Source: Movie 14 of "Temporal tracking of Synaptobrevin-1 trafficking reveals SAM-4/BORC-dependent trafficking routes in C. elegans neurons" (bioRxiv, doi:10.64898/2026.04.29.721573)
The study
The authors hold the synaptic vesicle protein SNB-1 (Synaptobrevin-1) in the endoplasmic reticulum (ER) of touch receptor neurons in living worms, release it by feeding biotin (the RUSH system), and follow which other proteins travel with it.

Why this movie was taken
It examines whether a vesicle-associated RAB protein is present on newly released SNB-1 carriers. It shows the major neurite of a PLM neuron in an anaesthetised wild-type L4 larva, 20 min after biotin feeding. Green is SNB-1::SBP::eGFP; magenta is mCherry::RAB-3 (the legend's title says RAB-3 but its text says RAB-27; the genotype, tbIs457; tbIs227, matches the RAB-3 movies). Overlap looks white. Single merged panel, spinning-disk microscopy, the two colours taken one after the other at 3.2 frames per second; playback 10 frames per second. No clock is printed. Scale bar 5 µm. The side on which the cell body lies is not stated.

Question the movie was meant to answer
Do moving SNB-1 vesicles in the neurite carry RAB-3 at this time after release, and how often?

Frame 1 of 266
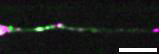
The PLM touch receptor neuron supplies its synapses by sending vesicle proteins along a thin neurite packed with microtubules. SNB-1, the vesicle v-SNARE, is made in the ER and normally leaves through the Golgi in carriers that the kinesin-3 UNC-104 is known to haul outward, while dynein drives return trips. RAB-3 is a small GTPase that attaches to membranes from the cytosol in its GTP-bound form, so it can join a carrier separately from SNB-1. Here SNB-1 was held in the ER by its SBP tag until biotin freed it 20 min ago; the experiment asks whether the moving SNB-1 carriers already bear RAB-3. At steady state in these neurons, only about 35-39% of moving carriers were counted as having both (PMC5716593, PMC11081264).

The neurite already contains SNB-1, in an elongated cluster, smaller puncta and a faint continuous line, which could be SNB-1 still in axonal ER or unresolved carriers. The large tapering mass at one edge of the field, rich in both proteins, is probably the edge of the cell body, as in the study's companion recordings of this neurite. One punctum along the neurite contains both proteins, the punctum beside the mass is mostly SNB-1, and a spot at the far end is almost entirely RAB-3. One frame cannot show which are moving. Because the channels are taken in turn, a fast shared carrier could look split, and compression makes the colour of faint foci only a guide.

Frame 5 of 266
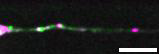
A carrier rich in RAB-3 is being hauled along the neurite toward the large mass, with no detectable SNB-1 of its own. The spot noted at the far end covers about 2.7 µm in 1.25 s, at roughly 3 µm/s at first and then near 1 µm/s. This directed run points to motor-driven transport on microtubules. If the large mass is the edge of the cell body, the carrier is heading home and dynein is the likelier motor, because microtubules in the PLM anterior neurite are mostly plus-end-out (PMC10470942). The slowing could reflect crowding, a weaker motor engagement or an approaching pause.

Alternating exposures could displace the two signals of so fast a carrier, yet no comparable SNB-1 punctum travels beside it, even as it slows. RAB-3 therefore seems able to travel without much newly released SNB-1. This carrier probably predates the release and may hold untagged synaptobrevin.

The bright SNB-1 cluster and the neighbouring punctum containing both proteins stay in place, so their overlap says nothing yet about moving SNB-1 carriers.

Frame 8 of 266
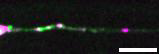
The RAB-3-rich carrier is still being driven toward the large mass, in uneven steps. It covers about 1.3 µm in 0.94 s, running at roughly 1.5 to 2 µm/s and then barely advancing in the last step. Its earlier slowdown was therefore not the start of a lasting pause; motors probably keep changing engagement or meeting local resistance on the microtubules. No distinct SNB-1 punctum accompanies it even during the slow step, when the delay between channels matters least, which strengthens the case that it carries little newly released SNB-1.

The SNB-1 cluster is less static than I noted: SNB-1 now extends from it toward the neighbouring RAB-3-positive punctum, filling in much of the gap. The cluster's end that contains both proteins stays put. This may be an SNB-1 carrier or tubule creeping out of the cluster, or signal shifting among unresolved vesicles; no separate moving SNB-1 carrier has emerged yet to score for RAB-3.

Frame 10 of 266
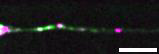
The neuron now moves a distinct SNB-1 punctum, the first one here that can be considered for RAB-3. The mostly SNB-1 punctum that sat beside the large mass shifts onto it and toward the field edge, covering roughly 1.2 µm in 0.63 s (about 2 µm/s), a speed that suggests motor transport. The RAB-3 next to it stays behind, so the SNB-1 carrier slides past that membrane rather than moving with it. Before moving it had little RAB-3 of its own; the whitening afterwards cannot be scored because it overlaps the RAB-3-rich mass.

The RAB-3-rich carrier heads the same way, now at a steadier 1.3 to 1.5 µm/s and still without a visible SNB-1 partner, so the two proteins appear to be moving on largely separate carriers here.

The SNB-1 cluster brightens at its end facing the RAB-3-positive punctum, but has not merged with it or released a carrier.

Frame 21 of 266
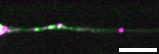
The RAB-3-rich carrier stops its run toward the large mass and reverses. It gains only about 0.25 µm, stalls for roughly a second, then backs up about 0.5 µm at nearly 1 µm/s and pauses again. The punctum containing both proteins and the large mass hold position, so this is not worm movement. Motors of opposite polarity probably share this carrier and trade control, though a local obstacle or slipping attachment could contribute. Even during the pauses, when channel delay hardly matters, it shows no clear SNB-1 punctum, so sequential imaging is unlikely to be hiding a bright SNB-1 load.

The SNB-1 cluster is pulling apart into two foci: one creeps about 0.4 µm toward the large mass while the other edges up against the RAB-3-positive punctum. Faint signal, partly RAB-3-positive, still links them, suggesting a stretched or crowded set of membranes. The end I had called stationary has therefore moved, but too little to score as a free carrier.

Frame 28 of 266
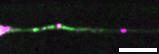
SNB-1 membranes are shifting along the neurite past a RAB-3-bearing site without taking its RAB-3 along. Over 2.2 s, the SNB-1 cluster on the large-mass side of that punctum dims, while SNB-1 builds up on the opposite side and ends as a bright stretch about 1.5 µm long. The punctum's own SNB-1 falls in the last two steps, yet its RAB-3 stays put. My description of it as one structure containing both proteins may therefore be wrong: SNB-1 membranes could have been overlying a parked RAB-3 organelle, separated from it by less than the resolution limit. The new stretch has little RAB-3, but its individual carriers cannot be followed, so passage past the site is inferred, and some SNB-1 may have come from elsewhere.

The RAB-3-rich carrier stays paused for almost 2 s, then steps about 0.3 µm away from the large mass, at roughly 1 µm/s. This renewed movement in the reversed direction suggests that its motors remained engaged or rebound, and it still shows no clear SNB-1.

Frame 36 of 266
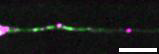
A small, weak focus carrying both SNB-1 and RAB-3 now moves, making it the best candidate so far for a shared carrier. It sits between the two SNB-1 foci, on the large-mass side of the parked RAB-3 punctum. Over about 1.5 s it closes roughly 0.8 µm and joins the outer focus, which whitens; a similar focus then reappears about 0.7 µm back. That looks like a short bidirectional excursion of one carrier, though two carriers crossing within the resolution limit would look the same. A second faint focus with both signals shifts about 0.5 µm the other way, beyond the parked punctum. So "largely separate carriers" holds for the bright carriers but may miss dim mixed ones.

The bright SNB-1 stretch beside the parked punctum condenses but stays there, suggesting that its membranes have stalled.

The RAB-3-rich carrier rests for just over a second, then resumes its reverse run, ending about 0.7 µm farther from the large mass, still without clear SNB-1.

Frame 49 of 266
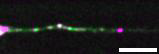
A small focus bearing both SNB-1 and RAB-3 completes its run to the parked RAB-3 site, making it the best shared-carrier candidate so far. For about the first second it moves alone between the two SNB-1 foci, pale with both proteins, and covers roughly 1 µm at about 0.8 to 0.9 µm/s. It then overlaps the SNB-1 focus beside the parked punctum. That focus bridges to the punctum and weakens as the punctum gains SNB-1 and whitens over the last 2 s. That sequence suggests local delivery, but fusion, docking and simple overlap all look alike at this resolution. At this speed the delay between channels barely separates the signals, although two small vesicles moving together would look the same.

Beyond the punctum, SNB-1 membranes spread away from the large mass. A weak focus advances about 1.5 µm in the first 2.8 s, at about 0.5 µm/s, and then slows. It is mainly SNB-1, and its RAB-3 is so faint that it remains a weaker candidate.

The RAB-3-rich carrier jitters in place for over 3 s, then runs about 1.1 µm back toward the large mass at nearly 2 µm/s. This second reversal supports bidirectional motor control over a simple obstacle. It still lacks a clear SNB-1 load.

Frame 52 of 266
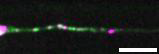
The parked site now appears to shed RAB-3, which suggests it holds several membranes rather than one organelle. Its punctum elongates and turns richer in RAB-3, and by the last frame a small RAB-3-rich focus lies about 0.7 µm away, on the side away from the large mass, while SNB-1 and RAB-3 remain together behind. A vesicle or tubule leaving is likely, but one frame of separation cannot exclude a different carrier becoming visible. The whitening I read as possible delivery may then have been partly transient overlap.

The RAB-3-rich carrier keeps running toward the large mass, covering about 1.1 µm in 0.94 s while slowing from roughly 1.7 to 0.8 µm/s, still without a clear SNB-1 load.

The weak mixed focus ahead of it has stalled, so its shared-carrier status remains unproven. SNB-1 also accumulates beside the large mass with little RAB-3, though individual arrivals cannot be traced.

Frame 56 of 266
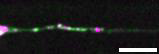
The neuron drives the RAB-3-rich carrier straight past the stalled, weak mixed focus, and the two membranes separate again. The carrier covers about 1.8 µm in 1.25 s, slowing to about 0.9 µm/s on its approach and then speeding up to nearly 2 µm/s as it clears the focus. SNB-1 reappears where the focus had been, now behind the carrier, so this was a crossing with no sign of lasting fusion or capture. The two probably use different microtubule tracks or have room to slip by. Their overlap lasted only a frame or two, which shows how easily passing carriers can mimic a shared one.

The RAB-3 focus I described as being shed has not run off. It blends into a pale stretch where RAB-3 and SNB-1 overlap beside the parked site, so a stretched or rearranging membrane group now seems likelier than a departing vesicle. Beyond it, the SNB-1 stretch resolves into several foci, but none can be followed as a free carrier.

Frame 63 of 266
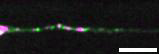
The RAB-3-rich carrier has now caught up with an SNB-1 focus and appears to be working its way past it. The carrier covers about 2.3 µm toward the large mass in 2.2 s, at roughly 1 to 1.7 µm/s until it meets the focus, then under 1 µm/s. SNB-1 had first gathered from several foci into one bright end, which stays nearly still as the carrier arrives. The two signals coincide for at least two frames, longer than in the previous crossing, then begin to separate: RAB-3 edges ahead while SNB-1 lies behind, about 0.3 µm farther from the large mass. Crowded membranes, brief tethering or motors meeting head-on could explain the slowing. Fusion looks unlikely, but the carrier is still paler than before, so SNB-1 transfer cannot be excluded until it clears the surrounding membranes.

Farther from the large mass, faint SNB-1 gathers into a small focus, whose source cannot be traced. The weak mixed focus remains stalled.

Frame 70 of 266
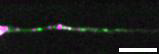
The neuron brings the RAB-3-rich carrier to the parked RAB-3 site, where it stops. It covers about 2.7 µm in 1.6 s, mostly at 1.4 to 2.3 µm/s, then coincides with that site and stays for the last 0.6 s. An established RAB-3 site may be a preferred stopping place, through tethering or local crowding, but overlap cannot show fusion, and the pause is still short.

On the way, the carrier clears the SNB-1 focus that had slowed it, which stays nearly in place. It emerges still dominated by RAB-3, so the crossing did not transfer a bright SNB-1 load. It then passes the mixed stretch, which persists behind it.

The parked site loses its whitish appearance on arrival while an SNB-1-rich spot sharpens in that stretch, so SNB-1 may have shifted out, though the path is unresolved. Farther out, an SNB-1 focus with little RAB-3 brightens and creeps about 0.6 µm away from the large mass, at only 0.3 µm/s.

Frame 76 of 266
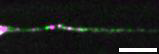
Two SNB-1 carriers now move with little RAB-3, giving the clearest evidence so far that released SNB-1 can travel without it. The bright focus between the large mass and the parked site advances about 1 µm away from the mass in 1.9 s, while a weak RAB-3 spot beside it stays behind. The outer focus goes the same way, about 1.5 µm in 1.9 s at roughly 0.8 µm/s; it dims in the last two frames but can still be followed. Both are slow enough that channel delay should not hide a bright RAB-3 load. A faint one is possible, especially on the outer focus, which set off close to where the weak mixed focus had stalled.

The RAB-3-rich carrier's stop at the parked site was temporary. Its signal stretches toward the large mass, then breaks away at roughly 2 µm/s, ending beside the oncoming SNB-1 focus. This suggests reversible docking or crowding, although the membranes could have exchanged while overlapped.

The carrier's departure reveals a pale punctum that still holds both proteins, but its SNB-1 is clearly weaker than before the visit. Some SNB-1 membrane has therefore probably shifted out, as I suspected, though strong RAB-3 also masked what stayed.

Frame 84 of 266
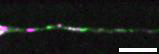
The RAB-3-rich carrier passes the oncoming SNB-1 focus without taking its SNB-1 along. It runs toward the large mass at about 2.4 µm/s, and the two signals coincide for only one frame. The carrier emerges still dominated by RAB-3, while most of the SNB-1 stays behind. This is another crossing rather than lasting fusion, and it again shows how a single-frame snapshot could falsely score a shared carrier.

The run ends abruptly where a different weak focus, bearing some RAB-3, had been sitting between the SNB-1 focus and the mass. The carrier pauses there, then creeps about 0.5 µm farther while its signal lengthens. Local tethering or crowding may be slowing it; the longer shape could be a stretched membrane or the carrier and resident focus partly resolved.

The SNB-1 focus has largely stalled short of the parked site, so its earlier advance was a brief run. The outer SNB-1 carrier keeps going, another 1.8 µm or so in 2.5 s, past resting foci and without clear RAB-3. This sustained outward run, away from the probable cell body, fits UNC-104-driven export. Beyond the parked site, SNB-1 and RAB-3 together extend toward the next SNB-1 cluster, but no shared carrier separates.

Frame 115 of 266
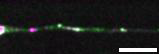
A released SNB-1 carrier leaves along the neurite with no clear RAB-3, while nearer the large mass the two proteins come together mainly at resting places. The outer SNB-1 carrier pauses for under 1 s, then runs about 3 µm in 3.4 s and leaves the field, far from the large mass, at about 0.9 µm/s. It is faint, so a weak RAB-3 load cannot be excluded. Another faint SNB-1 focus later leaves the cluster beyond the parked site and creeps about 1.4 µm outward.

The SNB-1 focus I described as stalled had only paused: after hovering for about 6 s more, it advances about 1.2 µm in 1.6 s onto the parked RAB-3 punctum, which whitens. It brings little RAB-3 and leaves a weak RAB-3 focus behind. The overlap lasts at least 1.6 s, consistent with docking or crowding; fusion cannot be resolved.

Farther out, SNB-1 condenses into a focus that holds still for over 6 s. A faint RAB-3 spot comes in from beyond it, rests for about 2 s, then covers about 1.2 µm in 1.6 s and is no longer separate as the focus lengthens and whitens. RAB-3 can therefore probably reach SNB-1 membranes on another carrier.

The neighbouring SNB-1 cluster also contracts about 0.8 µm toward the large mass. The RAB-3-rich carrier only jitters for nearly 10 s, suggesting that it is tethered or its motors are balanced.

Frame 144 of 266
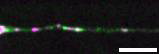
A released SNB-1 carrier pulls away from the parked RAB-3 site, so their association was a reversible stop, not fusion with full mixing. The two signals stayed together for about 6 s more, then SNB-1 emerged as a bright focus about 0.5 µm from the RAB-3 remnant, reaching about 0.9 µm on the side away from the large mass. That resumes the carrier's earlier direction. In the last 1.6 s it advances only about 0.2 µm/s net, too slow for channel delay to explain the split. It takes little visible RAB-3, leaving a pale punctum with RAB-3 and some SNB-1. Tethering or crowding probably held it until its motors re-engaged, though a small exchange of protein cannot be excluded.

Membrane also leaves the edge of the large mass, probably the cell body. SNB-1 bulges from it, then a focus separates and creeps about 1.2 µm outward in some 5 s. It looks SNB-1-rich as it leaves and pales as it reaches the weak mixed focus already resting there, so the RAB-3 seen with it may belong to that resident.

The RAB-3-rich carrier still only jitters, extending its rest to nearly 19 s. The next cluster outward stays put with both proteins, while the farther mixed focus shifts only about 0.3 µm and loses some SNB-1 brightness. Co-residence at resting sites therefore does not identify shared transport.

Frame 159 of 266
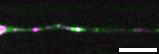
A mixed focus that had been resting far out now comes apart and sets off. An SNB-1 carrier with little visible RAB-3 shoots out of it first, away from the large mass, covering about 2 µm in 1.25 s (nearly 2 µm/s) before fading. The rest, which holds both proteins, follows more slowly, travelling about 2 µm in 4.7 s. Both proteins are still visible more than 1 µm into that trip, and at about 0.4 µm/s channel delay barely separates the signals, so this remainder is a strong candidate for SNB-1 and RAB-3 sharing a moving carrier. Its SNB-1 is very weak by the end, leaving a faint, elongated, RAB-3-dominated signal. The resting focus thus held several membranes with different loads, and two of them moving together could still mimic one shared carrier.

The SNB-1 carrier released from the parked site creeps for about 2 s, then jumps roughly 0.75 µm in under 1 s and joins the next mixed cluster. A weak RAB-3-bearing focus between them ends up behind it, suggesting another crossing. The cluster stays uneven, with SNB-1 on its near side, so docking or crowding fits better than complete mixing.

The RAB-3-rich carrier stays parked, now for about 23 s.

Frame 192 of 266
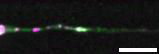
An SNB-1 membrane works its way through the mixed cluster beyond the parked site, so its arrival there was another pause or crossing rather than complete mixing. SNB-1 begins on the side nearer the large mass, overlaps the RAB-3-bearing part within about 2 s, then lies on the outer side by 3.4 s. Two foci about 0.6 µm apart are clearest at 5 s; compression sharpens their colour boundary but does not create the two peaks. They later draw back into one elongated, mostly pale cluster and do not leave. Tethering or crowding probably holds them together, and some membranes there may carry both proteins.

The far RAB-3-dominated carrier speeds up to about 0.9 µm/s and leaves the field within about 2.5 s. SNB-1 is barely detectable on it at first but visible again in its last frames, when the focus is compact and pale. RAB-3 remains the stronger signal. Its whole outward trip spans about 4 µm, which strengthens the case for a shared carrier, although resting SNB-1 along the track could add to it. A very faint streak later runs outward through the same stretch, too dim to score for either protein.

The RAB-3-rich carrier remains parked, now for about 33 s. Near the large mass, a small mixed focus becomes distinct but shifts only about 0.3 µm, so it cannot be scored as a moving carrier.

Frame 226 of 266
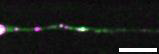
The neuron sends another SNB-1 carrier outward while most of its membranes rest. SNB-1 bulges from the outer side of the mixed cluster, then separates and covers about 2.2 µm away from the large mass in 1.9 s, at just over 1 µm/s. It shows little RAB-3 where it is bright enough to judge. It then fades among faint SNB-1 foci, from which still dimmer streaks seem to continue outward, too weak to score. The cluster becomes shorter and somewhat dimmer, so loss of SNB-1 membrane probably contributes, although bleaching could too.

At the parked RAB-3 site, another RAB-3-bearing membrane becomes distinct. A pale streak on the outer side of that site (away from the large mass) sharpens over about 7 s into a RAB-3-rich focus roughly 0.7 µm away, and remains there for the last 3 s or so. No approaching carrier can be followed, so it may be a newly arrived carrier or a local membrane group sorting itself out. Either fits a site where several membranes are held by tethering or crowding.

The RAB-3-rich carrier has now rested for about 44 s, jittering by only a few tenths of a micrometre. The mixed focus near the large mass also stays put. Neither adds a moving shared carrier.

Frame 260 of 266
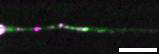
The neurite stays in its resting phase, apart from one short SNB-1 transfer between neighbouring resting places. Outside the parked site, an SNB-1 focus with little RAB-3 brightens beside the RAB-3-rich focus noted last time. It then moves about 1 µm away from the large mass in 1.25 s and reaches the inner end of the next mixed cluster, which brightens. The RAB-3-rich focus stays where it was, so here the two proteins part. It strengthens briefly, then pales over several seconds, while more SNB-1 foci appear along the gap, forming a beaded chain. Some SNB-1 membrane has probably overlapped it, but RAB-3 may also have left. Bleaching alone is unlikely, since the RAB-3-rich carrier stays bright.

With this arrival, the cluster shows two SNB-1-bearing foci about 0.7 µm apart, then draws together again, supporting several loosely held membranes rather than one fused compartment. Near the large mass, the small mixed focus dims and ends as two foci about 0.5 µm apart, so it too may have been more than one carrier, though this is clear only in the last few frames.

The RAB-3-rich carrier has rested for about 55 s. No sustained shared run appears.

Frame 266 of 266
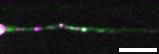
The neurite ends the recording at rest, and over these 1.9 s no carrier sets off. The cluster beyond the parked site compacts from an elongated shape into a rounder focus, shifting by less than 0.2 µm. A weak patch with relatively more RAB-3 remains on its inner side, so loosely held membranes have probably drawn closer together rather than fused. The beaded chain and parked site persist, and the RAB-3-rich carrier has now rested for about 57 s. Near the large mass, the two dim foci remain distinguishable in most frames, which strengthens the idea that the mixed focus there was more than one carrier.

Over about 83 s, the clearest moving SNB-1 carriers showed little RAB-3 and mostly headed away from the large mass, the probable cell body, while the most mobile RAB-3 carrier showed no clear SNB-1. Two moving foci did carry both proteins: the small one that reached the parked site early on, and the far one that later left the field. A third, weaker focus may have done so. Some shared transport is therefore likely, but one neurite with so few trackable carriers cannot give its frequency. Dim RAB-3 on SNB-1 carriers could have gone undetected, while overlap at resting sites does not show that the proteins travel together.

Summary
The PLM neuron moves SNB-1 and RAB-3 membranes along one thin neurite, where motor runs alternate with long stops. The large mass is probably the edge of the cell body, as in the companion recordings, so runs away from it are probably UNC-104-driven and runs toward it dynein-driven; motors are inferred, not seen.

From 0 to about 26 s, a RAB-3-rich carrier with no clear SNB-1 makes runs of roughly 1–3 µm/s, reverses twice, passes SNB-1 foci and pauses at a parked RAB-3 site (21–23 s). It then rests, jittering, for some 57 s until the end.

SNB-1 carriers move mostly outward, often with little RAB-3. One travels about 7 µm from 20 to 30 s and leaves the field. Another reaches the parked site (34 s), leaves it (42 s) and joins the next mixed cluster (48 s). Others set out at about 45, 61 and 76 s. Two foci with both proteins also move: a small one reaches the parked site at about 13 s, and a far one travels about 4 µm and leaves the field at 45–52 s. Elsewhere membranes draw together and separate without clear evidence of fusion.

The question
The movie answers partly. Most clearly trackable moving SNB-1 carriers had little or no visible RAB-3 (frames 66–97, 104–109, 135–153, 145–150, 198–204 and 245–249), and the most mobile RAB-3 carrier lacked clear SNB-1 (frames 1–84). Some sharing is likely: two moving foci showed both proteins (frames 34–44 and 144–167), and a third had faint RAB-3 (frames 31–45), though small vesicles moving together could mimic one carrier. "How often" cannot be estimated from one neurite with so few carriers, and compression hides dim RAB-3 and blurs the colour of faint foci. For comparison, about 35–39% of moving carriers had both proteins in earlier steady-state counts (PMC5716593, PMC11081264). A minority of shared carriers here would not be surprising, but this movie cannot show a change. Overlap at resting sites should not count. The legend's RAB-3/RAB-27 conflict should also be resolved.

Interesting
1. The parked RAB-3 site repeatedly holds membranes and lets them go (frames 43–52, 68–76 and 109–144). It could be a capture site or merely a crowded or narrow stretch. I am fairly sure of the stops, unsure of the cause. Longer recordings with a microtubule-end marker, followed by electron microscopy of the same site, could distinguish these.

2. A resting mixed focus sorts into carriers as it leaves: SNB-1 with little RAB-3 departs first and fast, then a slower carrier with both proteins (frames 144–167). RAB-3 may join only some of the membranes, or differently loaded vesicles may simply have rested together. The split is well supported, the cause is not. Simultaneous two-colour imaging, with photoconvertible SNB-1, would test both.

3. The RAB-3-rich carrier switches from reversing runs to a long rest and passes SNB-1 foci with its load largely unchanged (frames 52–56 and 76–84). Opposing motors may share it, with tethering or loss of motor activity ending the run. The behaviour is clear, but this is one carrier and anaesthesia may contribute. Partial loss of UNC-104 or dynein function would test motor control, and labelling endogenous SNB-1 would show whether it holds older protein.

